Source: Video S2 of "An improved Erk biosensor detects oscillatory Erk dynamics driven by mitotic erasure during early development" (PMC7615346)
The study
The authors alter an existing live reporter of Erk kinase activity, the Erk kinase translocation reporter (Erk-KTR), by changing its Erk-docking region, and test the modified version (modErk-KTR) in cultured cells, zebrafish and Drosophila.

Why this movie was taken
It is part of the first test of the modified reporter in cells. NIH-3T3 mouse fibroblasts were transfected with one of the two reporters, each fused to the green fluorescent protein Clover. Left panel: ERK-KTR; right panel: modERK-KTR, as labelled. By design, the reporter sits in the nucleus when Erk is inactive and moves to the cytoplasm when Erk phosphorylates it, so the cytoplasmic-to-nuclear ratio is the readout. Cells were serum-starved overnight (0.5% serum), then given 10% fetal bovine serum, and 30 min later the MEK inhibitor PD-0325901 (10 µM). Confocal, one time point every 1.5 min; the printed clock runs from -30 to 66 min. Zero is probably serum addition, but the caption does not say so. No scale bar is visible.

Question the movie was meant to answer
Does the location of each reporter change after serum and after MEK inhibitor, how soon, and do the two reporters behave alike or differently?

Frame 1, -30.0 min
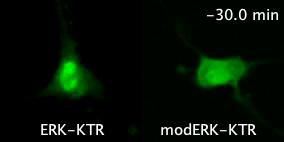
Each fibroblast carries a sensor for the last step of the Ras-Raf-MEK-Erk cascade, which relays growth-factor signals from surface receptors. The reporter contains a site where Erk docks, phosphorylation sites, and nuclear import and export signals. From earlier work on KTRs, phosphorylation weakens import and favours export, while phosphatases reverse this, so the reporter's position reflects the balance between kinase and phosphatase. Serum should activate the receptors and, through MEK, Erk; PD-0325901 should then cut Erk off from MEK, testing whether any exit from the nucleus depends on that route. Changing the docking region could alter how well Erk, or another kinase, recognises the sensor.

Both cells now appear to be in a low-Erk state, as expected after overnight starvation. The ERK-KTR cell holds most of its reporter in the nucleus, well above the faint cytoplasm that spreads into its processes; darker patches within the nucleus are probably nucleoli. The modERK-KTR cell also concentrates reporter in its nucleus, but its cytoplasm holds considerably more, so the contrast is weaker. That could mean some residual Erk activity, less efficient import, or simply a thicker, more compact cell adding out-of-focus cytoplasmic signal; one cell per reporter cannot separate these.

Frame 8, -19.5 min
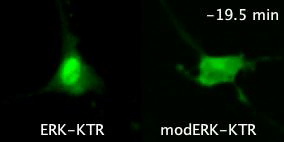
The modERK-KTR reporter is leaving the nucleus, as expected if Erk is now phosphorylating it faster than phosphatases can undo it. Its nuclear excess, about 1.4-fold until -27 min, fades at -25.5 and is nearly gone by -24. From about -22.5 the area the nucleus occupied is dimmer than the surrounding cytoplasm, which is brightest beside it. Exit within minutes fits shuttling of existing protein rather than new synthesis.

The ERK-KTR cell shows no such exit: its nucleus stays about three times brighter than the nearby cytoplasm and gains signal, although its brightest part is clipped, so it may look more even than it is. Either this reporter is less responsive or this cell has less active Erk; the movie cannot separate these.

If zero on the clock is serum addition, this exit precedes serum and would be a spontaneous or handling-induced Erk pulse. Spontaneous exits of ERK-KTR occur in MCF7 breast cancer cells, usually a few minutes after a protrusion (PMC6220176). No large protrusion is seen here: the modERK-KTR cell body draws in along one side while its processes become clearer. A focus change could contribute, but would less easily explain the nuclear reversal.

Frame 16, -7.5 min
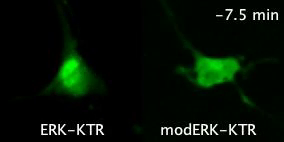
The ERK-KTR cell now shows a late, partial and short-lived response. Its nucleus stays bright until about -18 min, then dims between -16.5 and -12 min as the surrounding cytoplasm brightens. Its excess falls from about threefold to just under twofold, so it never evens out with the cell as a whole, although its dimmer half comes close to the thick cytoplasm beside it. By -9 to -7.5 min the excess is back to about two and a half-fold, still smaller than at -19.5. This could be a brief rise in phosphorylation that phosphatases or feedback on the Erk pathway then reversed. However, the nuclear edge also blurs at the low point, so a focus shift may exaggerate the dip.

The modERK-KTR reporter stays out of the nucleus, which remains a darker oval, best outlined from -16.5 to -9; at -7.5 it may be starting to fill. Holding the reporter there probably needs continued kinase activity, because import would otherwise restore it. The brightest cytoplasm beside the nucleus is probably a thicker part of the cell. The two reporters therefore differ in onset, extent and persistence here, but separate cells may also differ in their Erk dynamics.

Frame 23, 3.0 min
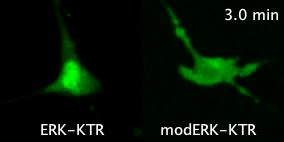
The modERK-KTR cell takes its reporter back into the nucleus before zero, so its early exit was a transient pulse. The dark nuclear oval fills steadily from -7.5 min and is level with the cytoplasm by about -3 to 0, as expected if kinase activity fell and phosphatases let import catch up. By 3 min a faint nuclear shadow is back, the first sign of renewed exit.

The ERK-KTR cell also recovers from its smaller dip: its nucleus is again more than two and a half times brighter than the nearby cytoplasm by -6 min and holds there to 1.5. At 3 min the nucleus is still far brighter, though the cytoplasm has brightened by about a quarter, perhaps the start of export.

The modERK-KTR cell starts a rapid change of shape at about the same time. Between 0 and 3 min its long process thickens and becomes beaded, and the side processes widen into blunt lobes. In fibroblasts, serum growth factors can drive Rac- and PI3K-dependent protrusion within minutes, so this fits serum added at zero. The cell body dims as the processes brighten, so flattening or a focal plane nearer the substrate may contribute. Both cells therefore meet the stimulus with their earlier activity largely reversed.

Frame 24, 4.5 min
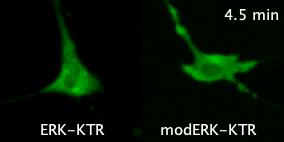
The ERK-KTR cell now exports its reporter in a strong, abrupt response. At 3 min its nucleus was still about two and a half times brighter than the nearby cytoplasm; by 4.5 min its signal has roughly halved into a darker oval, and the cytoplasm has brightened around it and up into the base of the long process. Loss on one side matched by gain on the other means existing protein moved, which bleaching or a focus shift would not explain. Phosphorylation has probably tipped the balance sharply toward export. The speed has a precedent: in wounded zebrafish muscle the same kind of reporter becomes mainly cytoplasmic within 2 to 3 min in fast-responding cells (PMC6170801). Because the brightest part of the nucleus was clipped, export may have begun by 3 min.

The modERK-KTR nucleus, level with its cytoplasm around zero, darkens further at the same time, confirming the renewed exit suspected at 3 min.

Two cells with different reporters responding within the same few minutes firmly favours serum at zero. The inhibitor should then come near 30 min, testing whether this export needs MEK.

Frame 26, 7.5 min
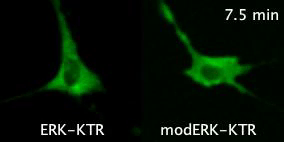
Both cells keep pushing reporter out of the nucleus, so phosphorylation probably still outpaces phosphatases several minutes into the serum response. The ERK-KTR nucleus, only slightly darker than its surroundings at 4.5 min, deepens through 6 min into a sharply bounded dark oval by 7.5, holding just over half the signal of the nearby cytoplasm. Its export is fast at first and then slower, as expected when the nuclear pool runs down.

The modERK-KTR nucleus darkens to almost the same degree while its cytoplasm stays bright. It started level with the cytoplasm at zero, so it had less reporter to lose than the ERK-KTR nucleus, yet it ends well below the level it reached during its earlier pulse. Both reporters now give the same reading, whatever their different starting points.

The modERK-KTR cell's lobes narrow and shorten while its long process stays beaded, so the burst of protrusion around zero is partly drawn back, probably as Rho- and Rac-driven actin remodelling continues. Slight thinning or refocusing could sharpen the nuclear outlines, but less easily explains deepening in both cells.

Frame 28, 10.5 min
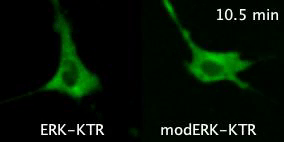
Both cells have settled near a plateau of reporter export. The ERK-KTR and modERK-KTR nuclei stay clearly darker than their cytoplasm from 7.5 to 10.5 min, with at most a slight further deepening, so most of the net movement was over within about 7 min of the clock's zero. The plateau is probably a balance rather than a halt: import and dephosphorylation continue, but active Erk re-phosphorylates the reporter fast enough to keep it out. It may also hide changes in Erk activity, because a nearly emptied nucleus can report little further increase. Neither reporter yet shows the return that feedback or phosphatases could bring.

The cell edges are still remodelling. The ERK-KTR cell puts out a faint lobe along its long process at 10.5 min, and the modERK-KTR cell blunts one side process while a small spike beside its nucleus recedes. This is probably serum-driven actin turnover, which need not depend on Erk.

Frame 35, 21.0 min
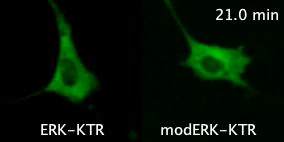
Both cells hold their reporter out of the nucleus throughout this interval, so kinase activity probably still outweighs phosphatases 21 min after the clock's zero. The ERK-KTR and modERK-KTR nuclei stay dark ovals at about half the signal of the nearby cytoplasm, with no steady refilling, so any feedback on the pathway has not yet visibly reversed export. Because import continues, sustained exclusion implies continued phosphorylation, giving the inhibitor a clear state to act on.

The cell edges keep remodelling while reporter position stays steady. The modERK-KTR cell fills much of the gap between its side lobes by 21 min, probably by spreading a thin lamella, and its long process becomes thinner. The lobe on the ERK-KTR cell's long process becomes an intensely bright patch from 12 to 15 min that is gone by 16.5; small dark holes appear there at about 18 and are clear by 19.5 to 21. A folding ruffle that left fluid-filled macropinosomes could explain this, as growth factors trigger macropinocytosis through closing ruffles in mouse fibroblasts (PMC4689489), but attached debris and unrelated vacuoles remain possible.

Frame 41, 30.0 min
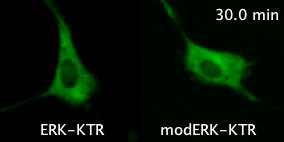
Both cells keep their reporter out of the nucleus right up to 30 min, so kinase activity probably still outweighs dephosphorylation when the inhibitor is due. The ERK-KTR and modERK-KTR nuclei remain dark ovals with no steady refilling. Their agreement gives both reporters a stable state for testing MEK dependence, and any inhibitor effect would not yet be expected at 30 min itself.

In the ERK-KTR cell, dark holes that lay well up the long process are found closer to the nucleus by 30 min, and the process there has smoothed. Inward movement would suit macropinosomes carried along microtubules, modestly supporting my earlier guess, though individual holes are hard to follow.

The modERK-KTR cell's long process develops a bright swelling from about 24 to 25.5 min, which then shifts toward the cell body, while a process on the opposite side lengthens. The swelling is probably a travelling bulge of cytoplasm behind a local actin-driven widening, not a change in Erk readout.

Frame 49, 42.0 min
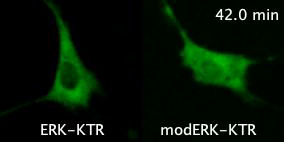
The modERK-KTR cell is now letting its reporter back into the nucleus, as expected if the inhibitor went in near 30 min and cut Erk off from MEK. With Erk dephosphorylated and inactive, phosphatases would clear the reporter's phosphates and import would win. The nucleus stays dark through about 37.5 min, is distinctly fuller by 40.5, and is nearly level with its cytoplasm at 42. The lag probably covers drug entry, decay of already active Erk and reporter dephosphorylation. A focus shift could blur the nuclear edge, but the small dark vacuole beside it remains visible.

The ERK-KTR nucleus remains a sharp dark oval, with no comparable refilling. Its reporter may be dephosphorylated or imported more slowly, or another kinase may be holding it out; residual Erk activity in this particular cell is also possible.

The modERK-KTR cell extends a thin process by 34.5 min and keeps it as the reporter returns, so edge remodelling has not stopped with the apparent fall in Erk activity.

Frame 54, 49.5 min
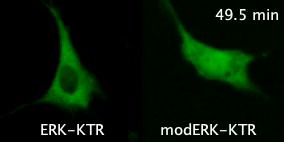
The modERK-KTR reporter has gone past even and is accumulating in the nucleus, so import now outpaces export, as expected if MEK inhibition has let phosphatases clear most of its phosphates. The nucleus, still a faintly darker oval at 42 min, is level with the cytoplasm by about 43.5, slightly above it at 45 to 46.5, and clearly brighter at 48 to 49.5, by roughly a third or more. The cytoplasm on either side changes little. The brightest area partly overlaps cytoplasm that was already bright, so cell thickness may exaggerate the excess, but thickness alone would not explain the steady reversal.

The ERK-KTR reporter remains excluded nearly 20 min after the inhibitor was due: its nucleus still holds only about half the signal of the nearby cytoplasm, with no sign of return. Residual Erk activity, another kinase or slow dephosphorylation could hold it out; the last becomes less likely the longer exclusion lasts.

The modERK-KTR cell's margin becomes smoother and its thin side process shortens, perhaps reflecting weaker protrusion as Erk signalling falls.

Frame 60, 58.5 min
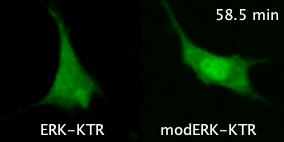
The ERK-KTR cell finally lets its reporter back into the nucleus, so its long exclusion was a delay rather than a failure to respond. Its nucleus begins to fill by 52.5 min, is clearly shallower at 54, a faint shadow at 55.5 and level with the cytoplasm by 57 to 58.5, about 14 min after the modERK-KTR cell reached that point. Once begun, its refilling takes only minutes, about as fast as in the modERK-KTR cell, which weakens slow dephosphorylation or import as the cause. Erk, or another kinase acting on this sensor, more likely stayed active longer in this cell and then fell below the level needed to hold it out. Fine detail softens from 55.5, so a focus shift could exaggerate the last step, but the earlier gradual filling supports real import.

The modERK-KTR nucleus keeps gaining reporter while its cytoplasm stays nearly steady, confirming the accumulation suspected at 49.5; by 58.5 it is almost twice as bright as the cytoplasm around it. By 57 it is sharply bounded, with darker spots that are probably nucleoli, a pattern cell thickness would not produce. Both reversals fit MEK-dependent export, though one cell each cannot assign the delay to reporter design.

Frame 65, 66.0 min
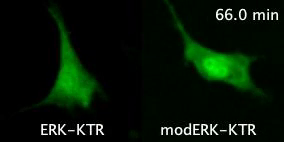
The ERK-KTR cell goes past even and accumulates reporter in its nucleus, so import now wins in this cell too. Its nuclear region brightens steadily from 58.5 to 66 min while the cytoplasm in the base of its long process hardly changes, ending roughly one and a half times brighter than the nearby cytoplasm. No sharp nuclear outline returns, so a thicker or slightly out-of-focus cell centre may contribute, but the steady rise where the dark oval lay is best explained by import. It is still well short of its nearly threefold starting excess when the movie ends.

The modERK-KTR nucleus brightens only gradually and levels off at about twice its cytoplasm, so its import and export are probably approaching a new balance with little kinase activity left. Its darker spots, probably nucleoli, remain visible.

The modERK-KTR cell's thin side process fades to a faint thread with a bead at its tip by 60 to 61.5 min, then shortens, probably retracting as adhesion or protrusion fails.

In these two cells, both reporters left the nucleus after serum and returned after the inhibitor was due, with modERK-KTR returning earlier and further; single cells cannot tie that difference to reporter design.

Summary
Each fibroblast carries a shuttling Erk sensor: phosphorylation favours nuclear export, and phosphatases let import win again. After starvation, the ERK-KTR cell held its reporter mainly in the nucleus (nearly three times the nearby cytoplasm), and the modERK-KTR cell did so more weakly (about 1.4 times). Before zero, both cells showed a transient exit. The modERK-KTR reporter left the nucleus from -25.5 to -22.5 min and came back level with the cytoplasm by -3 to 0; the ERK-KTR nuclear excess dipped to just under twofold near -13.5 min and recovered by -6. Basal kinase activity was therefore probably not silent.

Serum most likely arrived at zero. ERK-KTR left abruptly between 3 and 4.5 min, modERK-KTR left again over the same minutes, and both levelled off by about 7.5 to 10.5 min at roughly half the signal of the cytoplasm. Exclusion lasted past 30 min, implying that phosphorylation kept opposing import. With Erk probably cut off from MEK by inhibitor given near 30 min, modERK-KTR refilled the nucleus from about 39 to 40.5 min, was level by 43.5 and ended about twice as bright as the cytoplasm. ERK-KTR refilled later, from 52.5 min, was level by about 57 to 58.5 and ended roughly 1.5 times brighter. Cell edges remodelled throughout.

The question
The movie answers this partly. Both reporters move to the cytoplasm after serum (0 versus 10.5 min) and return after the inhibitor was due (30 versus 66 min). Serum export is visible by 4.5 min in both. Return is clear about 10 min after the inhibitor for modERK-KTR but only after about 24 min for ERK-KTR, which does not regain its starting nuclear excess before the movie ends. The direction of response and the exclusion reached after serum are therefore alike, while pre-serum behaviour and recovery differ. With one cell per reporter, no vehicle control, no independent Erk measure and inferred addition times, the movie cannot say whether the differences come from reporter design.

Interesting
First, both cells show a reporter pulse before serum that reverses by itself, larger and earlier with modERK-KTR. This could be spontaneous or handling-induced Erk activity; spontaneous ERK-KTR exits are known in MCF7 cells (PMC6220176). The modERK-KTR pulse is clear; the ERK-KTR dip may be exaggerated by focus, and the cause is uncertain. Imaging many untouched starved cells, with and without MEK inhibitor pretreatment, would test it.

Second, the modERK-KTR nucleus stands out more after the inhibitor (about 2-fold at 66 min) than after starvation (about 1.4-fold at -30 min). Starvation may leave residual MEK-Erk activity that the inhibitor removes. I am moderately sure of the difference, though the starved cell was more compact and probably thicker. Inhibiting MEK in starved cells, with a co-expressed nuclear marker and phospho-Erk staining, would test it.

Third, the ERK-KTR cell stays excluded for more than 20 min after the inhibitor was due, then refills about as fast as the modERK-KTR cell did. In HEK293 cells an Erk inhibitor returns a related Erk KTR within about 15 min (PMC11871455), so the lag is long. Erk may have stayed above a threshold in this cell, or another kinase held the sensor out; a binding-site mutation that reduces Cdk1-linked cross-talk in ERK-KTR shows that the second is possible (PMC11871455). The delay is clear; the mechanism is a guess. Co-expressing both reporters in different colours in one cell, with selective Erk or Cdk inhibitors, would separate cell from sensor.

